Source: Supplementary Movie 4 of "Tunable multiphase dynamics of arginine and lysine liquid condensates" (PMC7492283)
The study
The authors make liquid droplets (condensates) in vitro, without cells, by mixing positively charged homopolymers, poly-L-lysine (polyK) or poly-L-arginine (polyR), with negatively charged uridine nucleotides or poly-uridine RNA. They measure the droplets' material properties and test how the two polymers behave when both are present.

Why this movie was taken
It is part of a set testing whether the order in which components are added matters, at several UTP concentrations. Here droplets of polyR (50 residues, Dylight594-labelled, false-coloured purple) and UTP are formed first, and FITC-labelled polyK (green) is then added. UTP is 4 mM; in the paper's related experiments each polymer is at 6 mM monomer, and about 3 mM UTP would charge-match both. Single merged two-colour view by spinning disk confocal microscopy, in a coverslip-bottom well coated to limit wetting. The printed clock runs from 0 to 298 s, about 1 s per frame. Scale bar 20 µm.

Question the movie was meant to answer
After polyK is added, where does each polymer go over about 5 min, and do the existing droplets change?

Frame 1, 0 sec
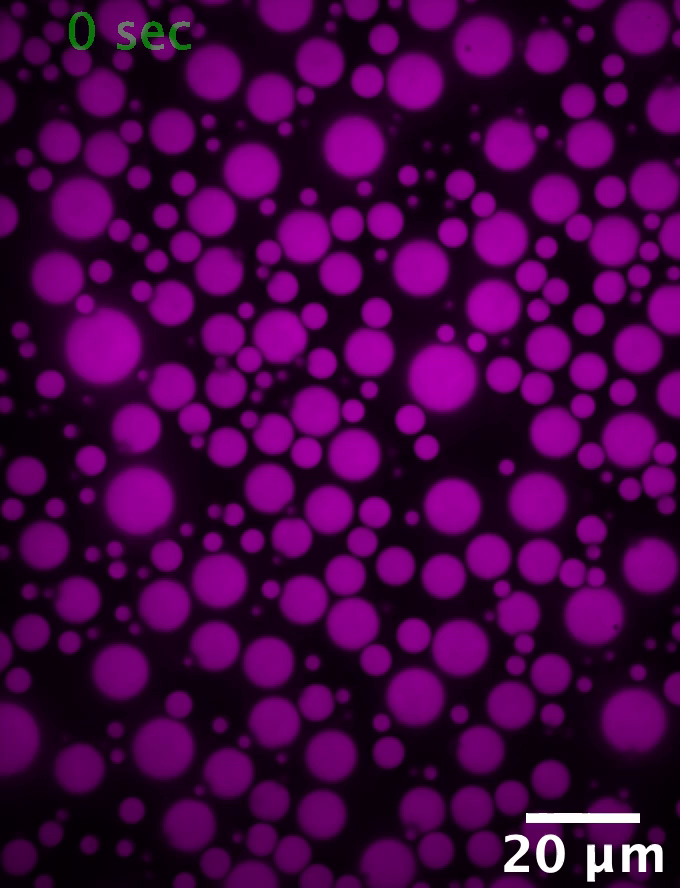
This is a cell-free model of a membraneless organelle. Cationic polyR chains and the multivalent anion UTP attract one another and release counterions, separating into a polymer-rich liquid (a coacervate) within a dilute solution. Arginine's guanidinium group can also stack on the uracil base and hydrogen-bond to phosphate, so in related work polyR binds nucleotides more tightly than polyK and makes more viscous droplets. The experiment asks whether polyK, arriving second, mixes into the polyR phase, displaces polyR, or condenses separately. If the related 6 mM monomer concentrations apply, polyR needs only about 1.5 mM UTP for charge balance, so by that count the 4 mM here could also pair with polyK; whether the surplus is enough in practice is what the movie tests.

At the start, the polyR/UTP phase is already well condensed: Dylight-polyR fills droplets from about 1 to 13 µm across and is faint between them, so most of the visible polyR is in the dense phase. Their round outlines point to liquid shaped by surface tension and little wetting of the coated glass. Their interiors are even, apart from one tiny dark dot in each of two large droplets. Many neighbours touch or overlap without having merged, which fits slow fusion or droplets lying at different heights. No FITC-polyK signal is detectable yet, so this is the baseline.

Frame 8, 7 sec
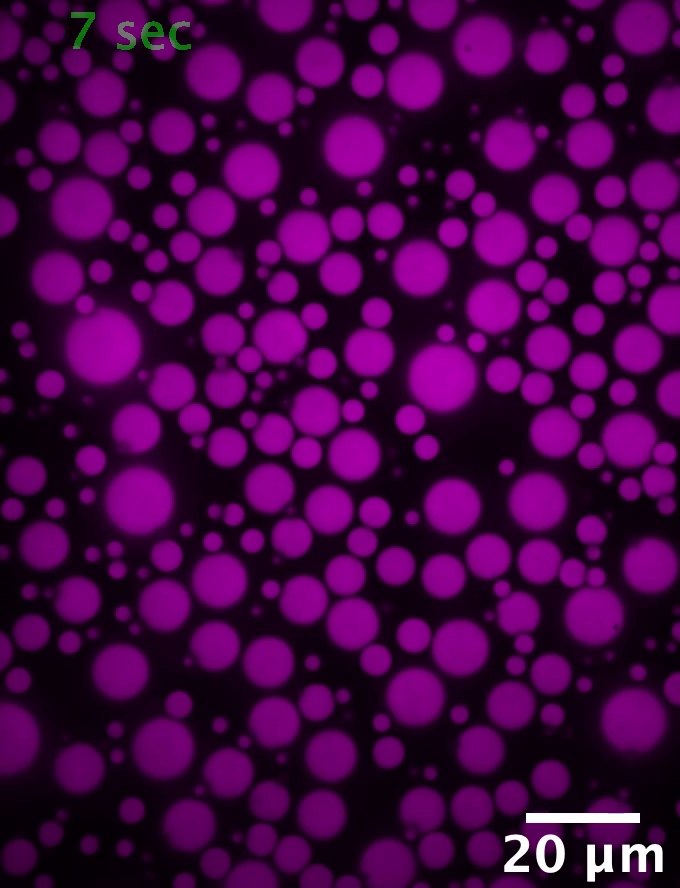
The polyR/UTP droplets do not visibly change over these 7 s: each keeps its size, round outline and even Dylight-polyR signal, and the solution between them stays dark. The polyR phase therefore looks steady on this timescale, so later changes can be judged against it. FITC-polyK is still undetectable both in and between droplets, so it has probably not reached this field in visible amounts, and the stability says nothing yet about how polyR responds to it.

Even the smallest droplets, about 1 µm across, hold their positions. Freely suspended in water, they should wander a few micrometres by Brownian motion in this time, so they are probably resting on the coated glass and weakly held there, despite little wetting. Touching neighbours also remain separate, which still fits either slow fusion or contacts that only appear to touch because the droplets overlap in projection.

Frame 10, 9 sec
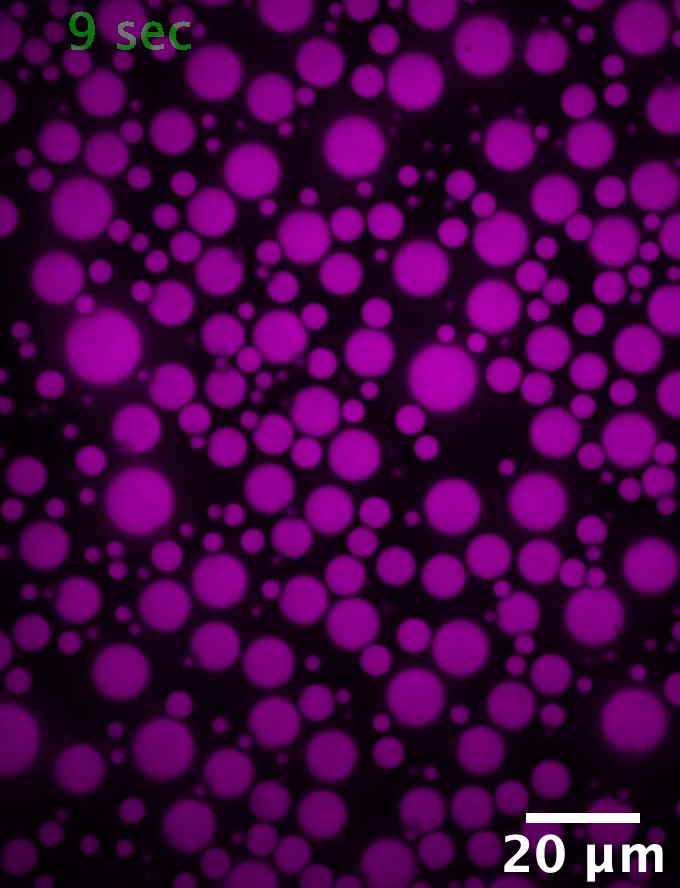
The polyR/UTP droplets are still unchanged at 9 s, with the same sizes, positions and even Dylight-polyR signal. FITC-polyK remains undetectable, so polyR has not yet visibly responded to it.

A brief focus shift at 8 s, reversed by 9 s, dimmed the smallest droplets and made the largest look slightly wider; this is not dissolution or growth. It does show how the droplets sit. If the focus moved upward, it passed above the small droplets and closer to the equators of the large ones, as expected for near-spherical liquid beads resting on the coated glass. That supports the earlier inference of settled droplets with little wetting. It also means the usual plane probably cuts the largest droplets below their widest point, so the 13 µm given earlier slightly understates their diameter. The disturbance could come from polyK being pipetted into the well, but without FITC signal that is only a guess.

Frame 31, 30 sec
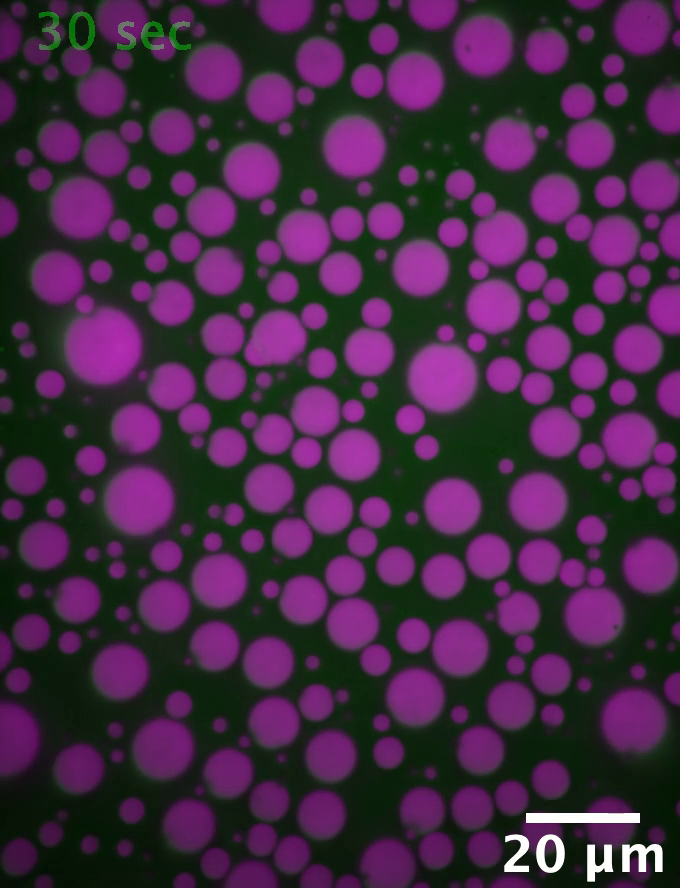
FITC-polyK has now reached the polyR droplets. It becomes detectable at 23-24 s and climbs steadily in the dilute phase to 30 s. Over the larger droplets it is at first brighter than in the adjacent solution, by roughly 30% at 25 s, and this excess falls to about 10% by 30 s as the solution catches up. PolyK may therefore be entering the polyR/UTP liquid within seconds. However, droplets can also act as lenses that gather light from labelled solution above, and bright fringes on only the outward sides of many droplets point to such refraction. PolyR stays concentrated in the droplets with no visible rise between them, so it is not being displaced measurably. Some of the tiniest polyR droplets begin to stand out in FITC at 30 s, but no polyK droplets separate from polyR are evident.

At 30 s, a droplet about 4 µm across starts to coalesce with its larger neighbour and still bulges from its side. This confirms that the polyR phase is liquid. Most other close neighbours remain separate. Flow from the addition may have pressed this pair together, or incoming polyK may have weakened the barrier between them; one clear event cannot decide.

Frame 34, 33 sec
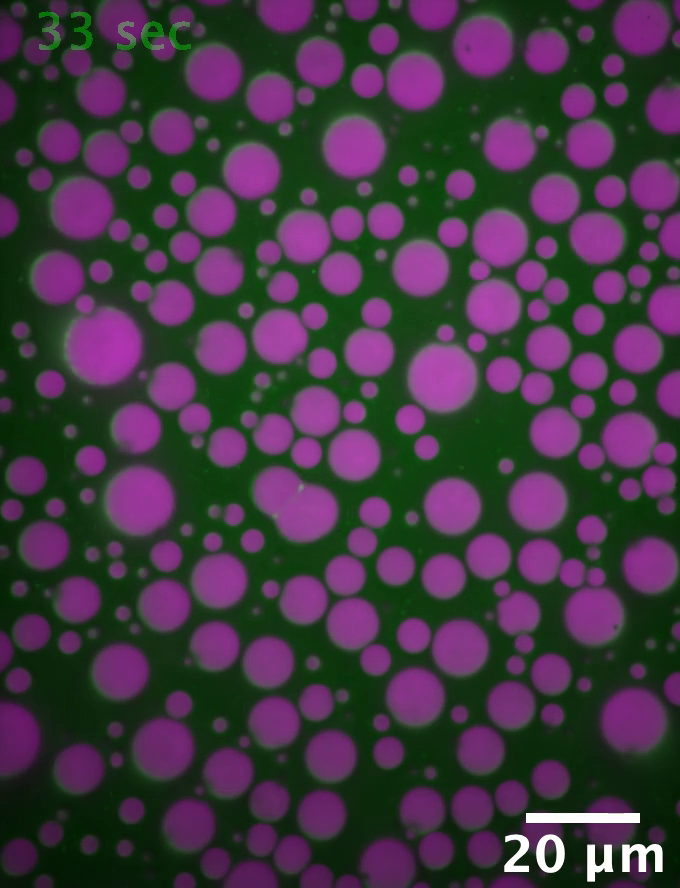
PolyK's arrival now coincides with a burst of coalescence among the polyR droplets. At least four more pairs or small groups join within 3 s, after almost none before FITC appeared. Two droplets about 7-8 µm across pass through a capsule shape and become nearly round in about 1 s, so the polyR liquid relaxes quickly. This weakens the earlier idea that slow fusion kept neighbours apart; a barrier to contact is more likely, and polyK may be lowering it, though flow could also push droplets together.

PolyK is also gathering on the polyR phase itself. More than a hundred FITC specks now dot the field, and about nine in ten coincide with tiny polyR droplets that were mostly there before polyK came, so they are mainly small droplets taking up or adsorbing polyK rather than new polyK/UTP droplets. Droplets under about 2.5 µm now read about 1.2 times the adjacent solution, as expected if polyK collects at surfaces, which dominate small droplets. Bright beads begin to form on the largest droplet, and two FITC-bright points at the neck of the newest joining pair suggest polyK-rich material caught at the seam. FITC keeps rising in the dilute phase, and polyR remains in the droplets.

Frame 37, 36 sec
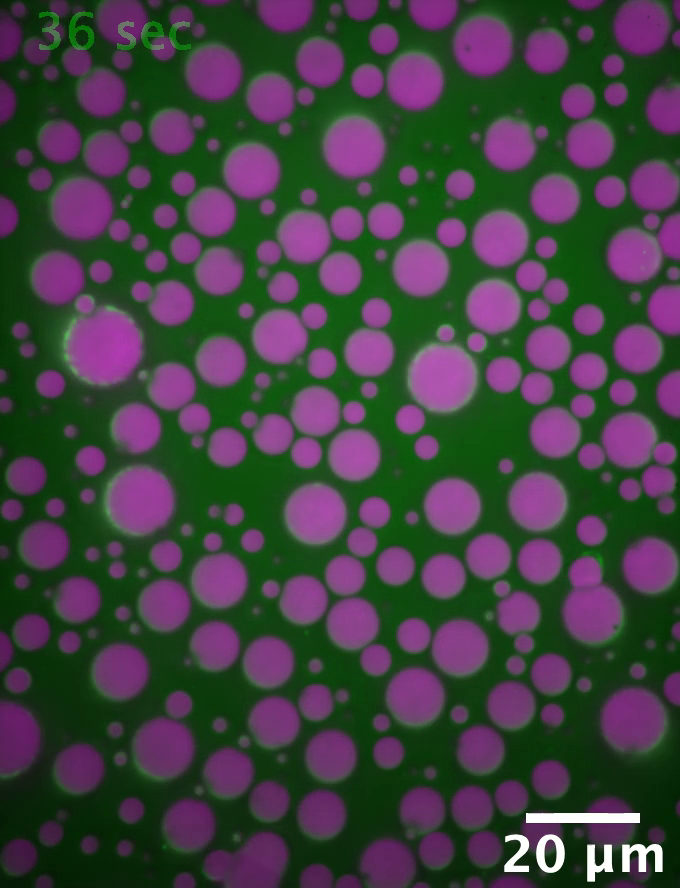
PolyK is now building up at the surfaces of the largest polyR droplets as patches. On the largest droplet the FITC rim has broken into bright beads with gaps, and the other big droplet near mid-field gains an almost continuous, finely beaded rim. A uniform adsorbed layer should not bead, so these are probably small polyK/UTP-rich domains forming on the surface. The tiny polyR droplets do the opposite: their FITC falls from about 1.2 times the adjacent solution at 33 s to about equal by 36 s, and most specks fade although the polyR droplets beneath them remain. PolyK enrichment on them is therefore already reversing as polyK in solution keeps rising. The interiors of the larger droplets, brighter than the solution when polyK first arrived, are now slightly dimmer than it.

Coalescence continues. The pair that was joining becomes round within about 2 s and its seam points disappear from view, while another merged droplet, near the right edge, keeps FITC points inside, so fusion can apparently engulf polyK-rich material. At a new junction, an FITC loop sits beside the joining droplets. It may be shed shell, or a colour offset caused by fast motion. PolyR remains concentrated in the droplets.

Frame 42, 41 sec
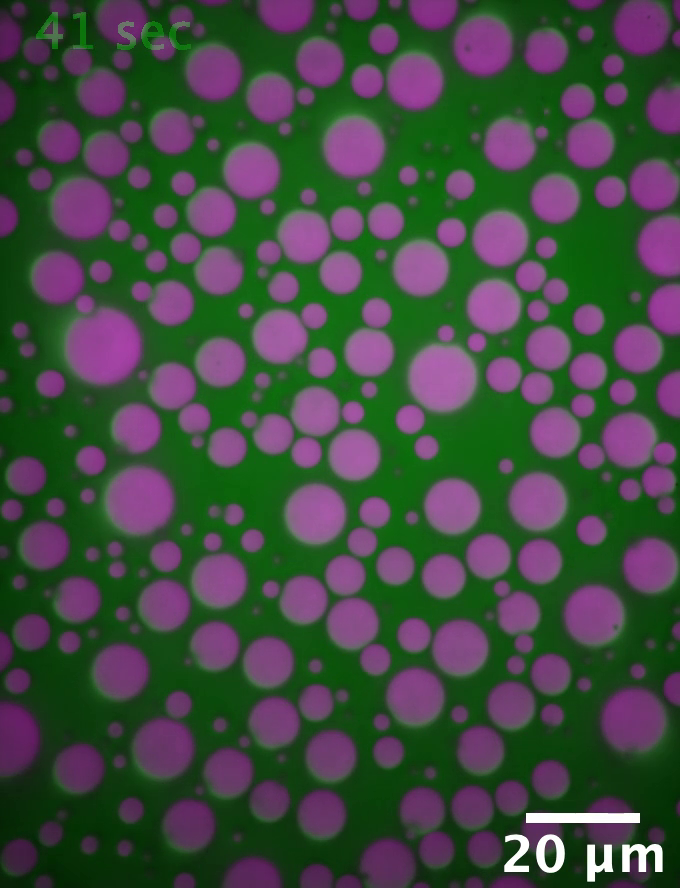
The polyK-rich surface material proves transient: the FITC beads on the largest droplet are still bright at 37 s, mostly gone at 38 s and absent by 41 s, and the last specks on tiny polyR droplets fade with them. PolyR edges keep the same sharpness throughout, so a focus change does not explain the loss. Small polyK/UTP domains would vanish like this if they dissolved as polyK went on arriving: when polycation outnumbers the UTP available to it, such domains can redissolve. Spreading into the polyR liquid would also fit. The fringes that remain face away from mid-field and were there from the first FITC signal, so they are probably refraction by the droplets rather than polyK shells.

FITC rises most in the solution, and droplet interiors now read about 10-20% below their surroundings, so they show no polyK enrichment; haze makes any uptake hard to measure.

Coalescence stops by about 38 s, after the pair beside the FITC loop and the pair at the right edge become single droplets, and contacts then persist. Fusion thus ran alongside the surface enrichment. In related droplets, an added oppositely charged molecule first cancels and then reverses surface charge (PMC11053090); polyK may have briefly neutralised UTP-rich surfaces in the same way, although flow remains possible. PolyR remains condensed.

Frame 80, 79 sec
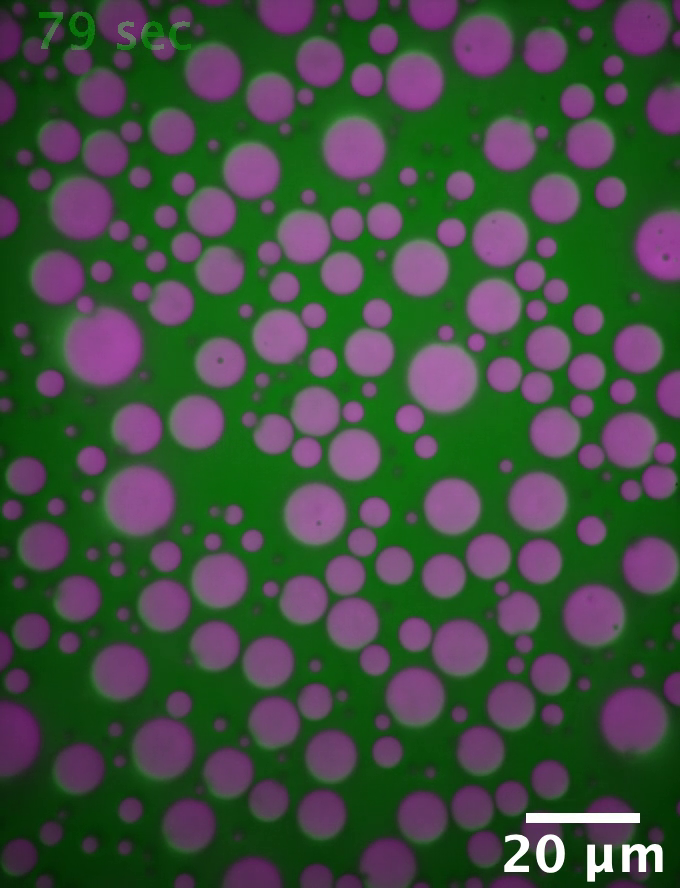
PolyK delivery peaks and levels off: FITC in the dilute phase rises until about 58 s, then falls by about 5%, while polyR stays concentrated in its droplets. The interiors read about 10-20% dimmer than adjacent solution, so any polyK uptake by 79 s is modest. The smallest droplets, briefly the richest in polyK, are now among the darkest, so that enrichment has not been retained.

Coalescence resumes, sparsely. At the right edge, one droplet absorbs first one neighbour at 50-52 s and then a second by about 58 s, and a pair near the bottom joins at 55-56 s. Left of mid-field, two droplets join at 66 s and are round within about a second, and a third neighbour is absorbed at 77-78 s. The polyR phase therefore remains fluid. Most contacts persist unfused.

Tiny dark inclusions appear inside several larger polyR droplets, one from about 41 s and others by 50-60 s. All of the new ones lie in droplets that fused after polyK arrived, so solution or polyK-rich material engulfed during fusion probably seeds them. They are probably small vacuoles of dilute phase, which may also be fed by composition changes as polyK enters or draws UTP out. Their FITC content is unresolved.

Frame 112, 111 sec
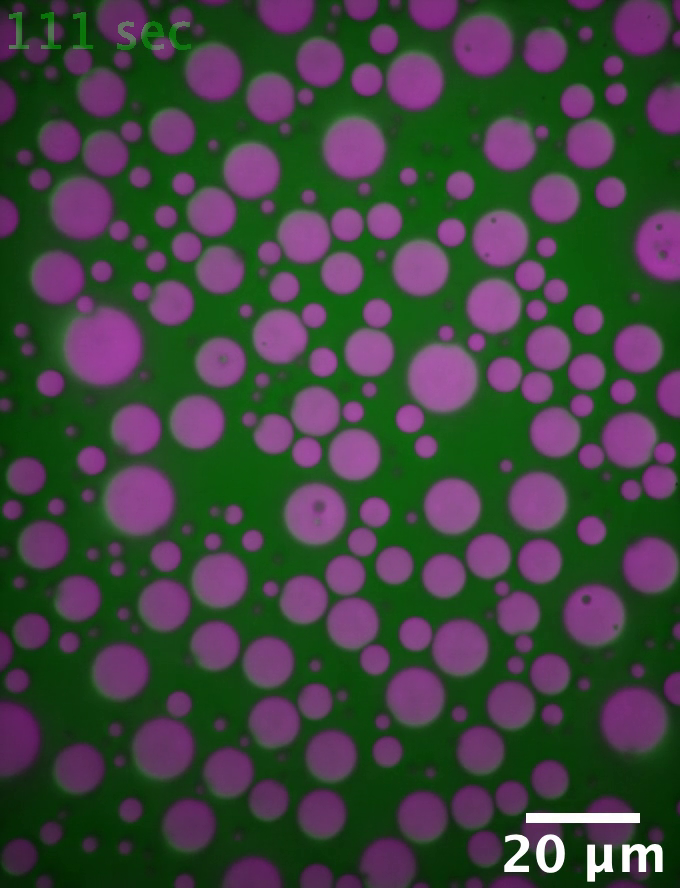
The polyR droplets now carry clear internal vacuoles. The one in the large central droplet goes from a dot to about 2 µm. Another, about 1.4 µm, becomes obvious near the top of a big droplet to its right, which had absorbed two small neighbours at about 36 s. Small paired vacuoles become clearer in other large droplets, though some may have drifted into focus. Every droplet with a new vacuole so far is a fusion product, while most large unfused droplets stay uniform, which favours material trapped at fusion as the seed.

The central vacuole looks darker for FITC than the solution, the one to its right nearly matches it, and some others look slightly brighter, so their polyK content cannot be read from this. They are probably water-rich fluid within the polyR phase. In DNA liquid droplets, vacuoles likewise appear and grow when the droplet's composition is changed (PMC10275875); here UTP leaving to pair with polyK is a plausible but unproven driver.

The larger droplets barely change and none clearly fuses, but those about 4-6 µm across lose on average 0.1 µm in diameter. FITC dims by about 14% in the solution and in proportion over the droplets, perhaps from bleaching. PolyR stays condensed.

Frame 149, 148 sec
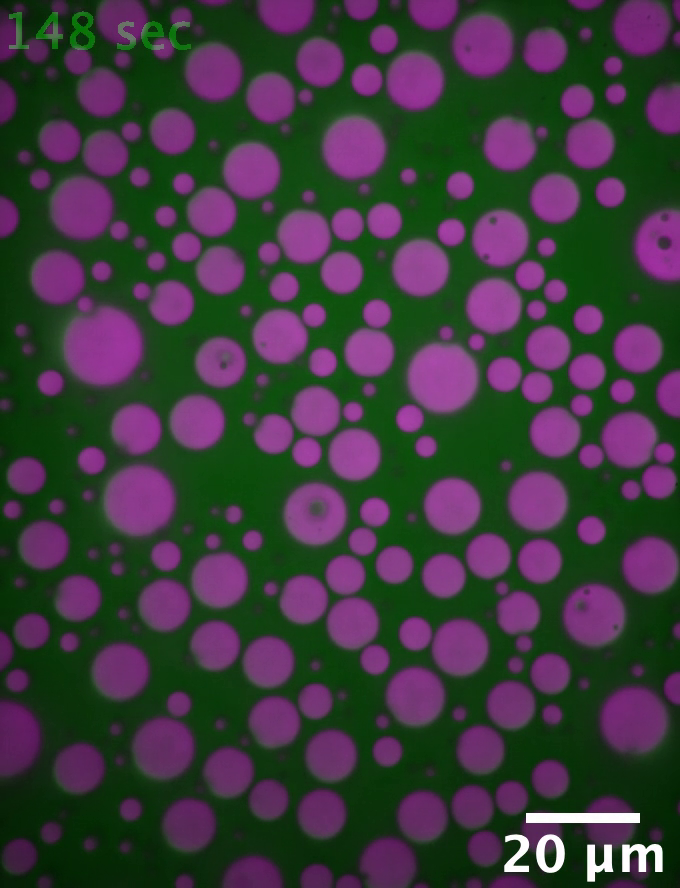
The vacuoles inside the polyR droplets now prove to be mobile. The central droplet's vacuole sharpens to about 3 µm by 130-136 s, then fades to a hazy patch by 148 s. In FITC it changes from darker than the droplet, through equal when sharpest, to brighter as it blurs, as a refracting cavity would when passing through the focal plane. Its apparent growth is therefore partly approach into focus, and it holds FITC at about the level of droplet and solution when seen sharply, as dilute phase should. The vacuole in the droplet to its right blurs over a similar period and shifts, leaving a smaller dark one near its original site. Meanwhile, a vacuole near the centre of the right-edge droplet reaches about 2 µm. Buoyant, water-rich fluid rising through a viscous liquid would do this, although release at the surface is possible.

The smaller polyR droplets are meanwhile shrinking: those about 4-6 µm across lose on average 0.2 µm in diameter over this interval, still bright and sharp-edged, and some of the tiniest fade from view. The largest keep their size and none fuses. So the polyR phase is losing material from its small droplets, perhaps as polyK draws UTP away. FITC-polyK keeps dimming, with no new polyK-rich compartment.

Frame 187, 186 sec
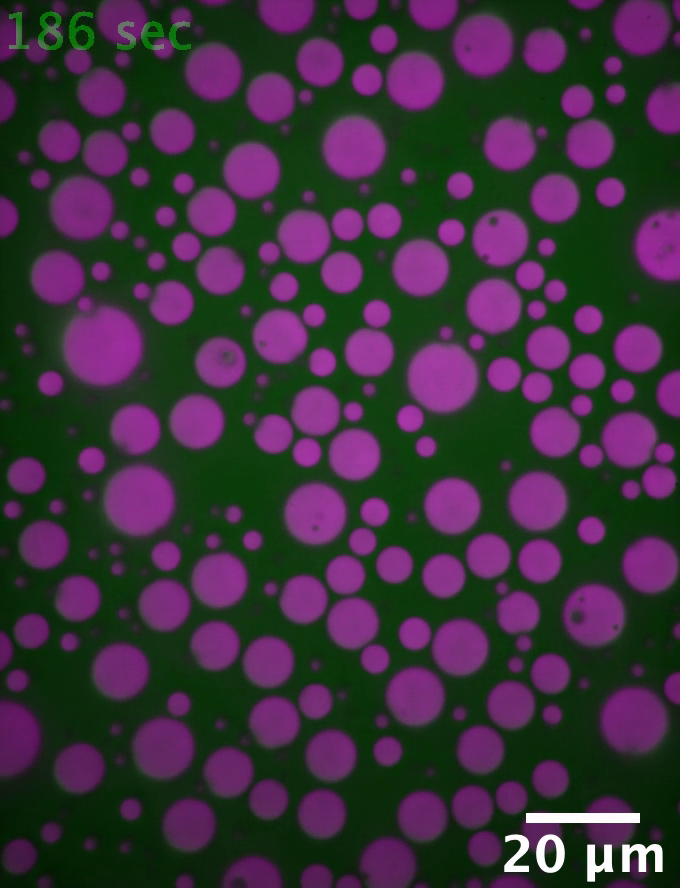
The polyR droplets now appear to go through repeated rounds of vacuole appearance and loss. The central droplet's hazy vacuole is gone by 154 s, and a new dark dot then slowly becomes clearer in its lower half. The right-edge droplet's central vacuole stays distinct until about 161 s, then blurs and is lost by 180 s. In the lower-right droplet, the blurred vacuole drifts more than 2 µm through the interior and sharpens again at about 2.5 µm, so it has moved within the liquid rather than newly formed.

Such turnover suggests that water-rich fluid is still moving, and perhaps still being expelled, inside polyR more than two minutes after polyK arrived. Whether vacuoles burst at the surface or leave the focal plane remains open: losing a 3 µm vacuole would shrink an 11 µm droplet's diameter by under 1%, too little to judge here.

Droplets about 4-6 µm across lose a further 0.1 µm or so in diameter and more of the tiniest fade, so small polyR droplets continue to dissolve slowly while large ones persist. No coalescence is visible, even between close neighbours. FITC dims further over solution and droplets alike, giving no sign of polyK accumulation.

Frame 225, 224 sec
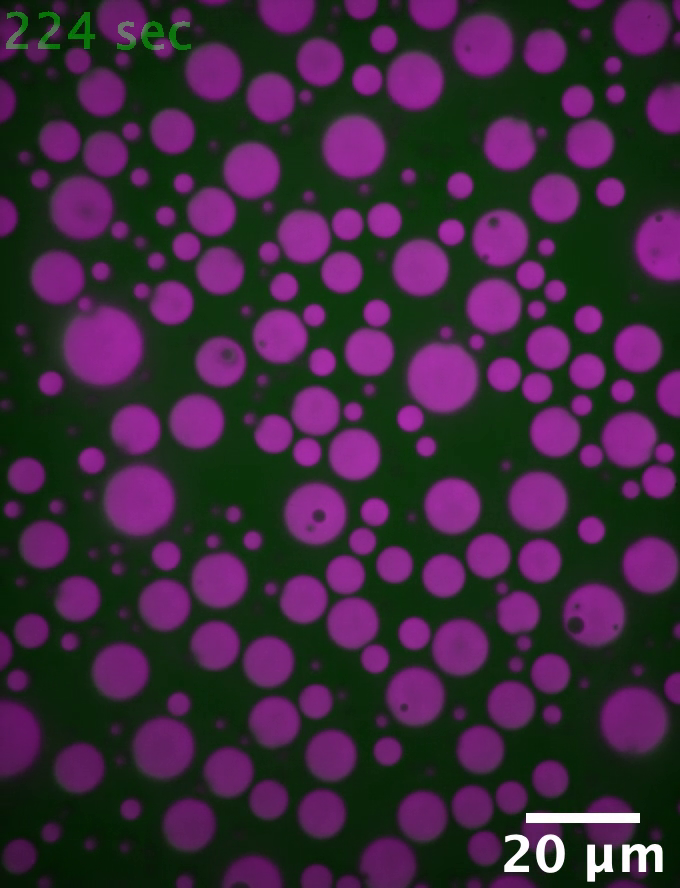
Vacuoles are still appearing and moving in the polyR droplets almost 200 s after polyK arrived, so the change triggered earlier has not settled. In the central droplet, a faint patch near the middle gradually darkens into a vacuole just over 2 µm across, overtaking the lower dot described before. A new vacuole of about 1 µm becomes visible in a large droplet below it, which had shown none and had not visibly fused. The lower-right droplet's vacuole becomes darker and reaches about 3 µm. Continued solvent expulsion would explain these gains, although vacuoles rising into the focal plane would look similar.

That last vacuole slides along the droplet's edge without opening to the solution, so a thin polyR film can apparently survive for tens of seconds. Release at the surface is therefore not automatic, though earlier vacuoles could still have burst.

Droplets about 4-6 µm across have now lost roughly 0.6 µm in diameter since 79 s, nearly a third of their volume, while those above 10 µm are unchanged. PolyR thus stays condensed overall but leaves its smaller droplets. No coalescence is visible. FITC-polyK dims further both outside and over droplets, with no polyK-rich compartment.

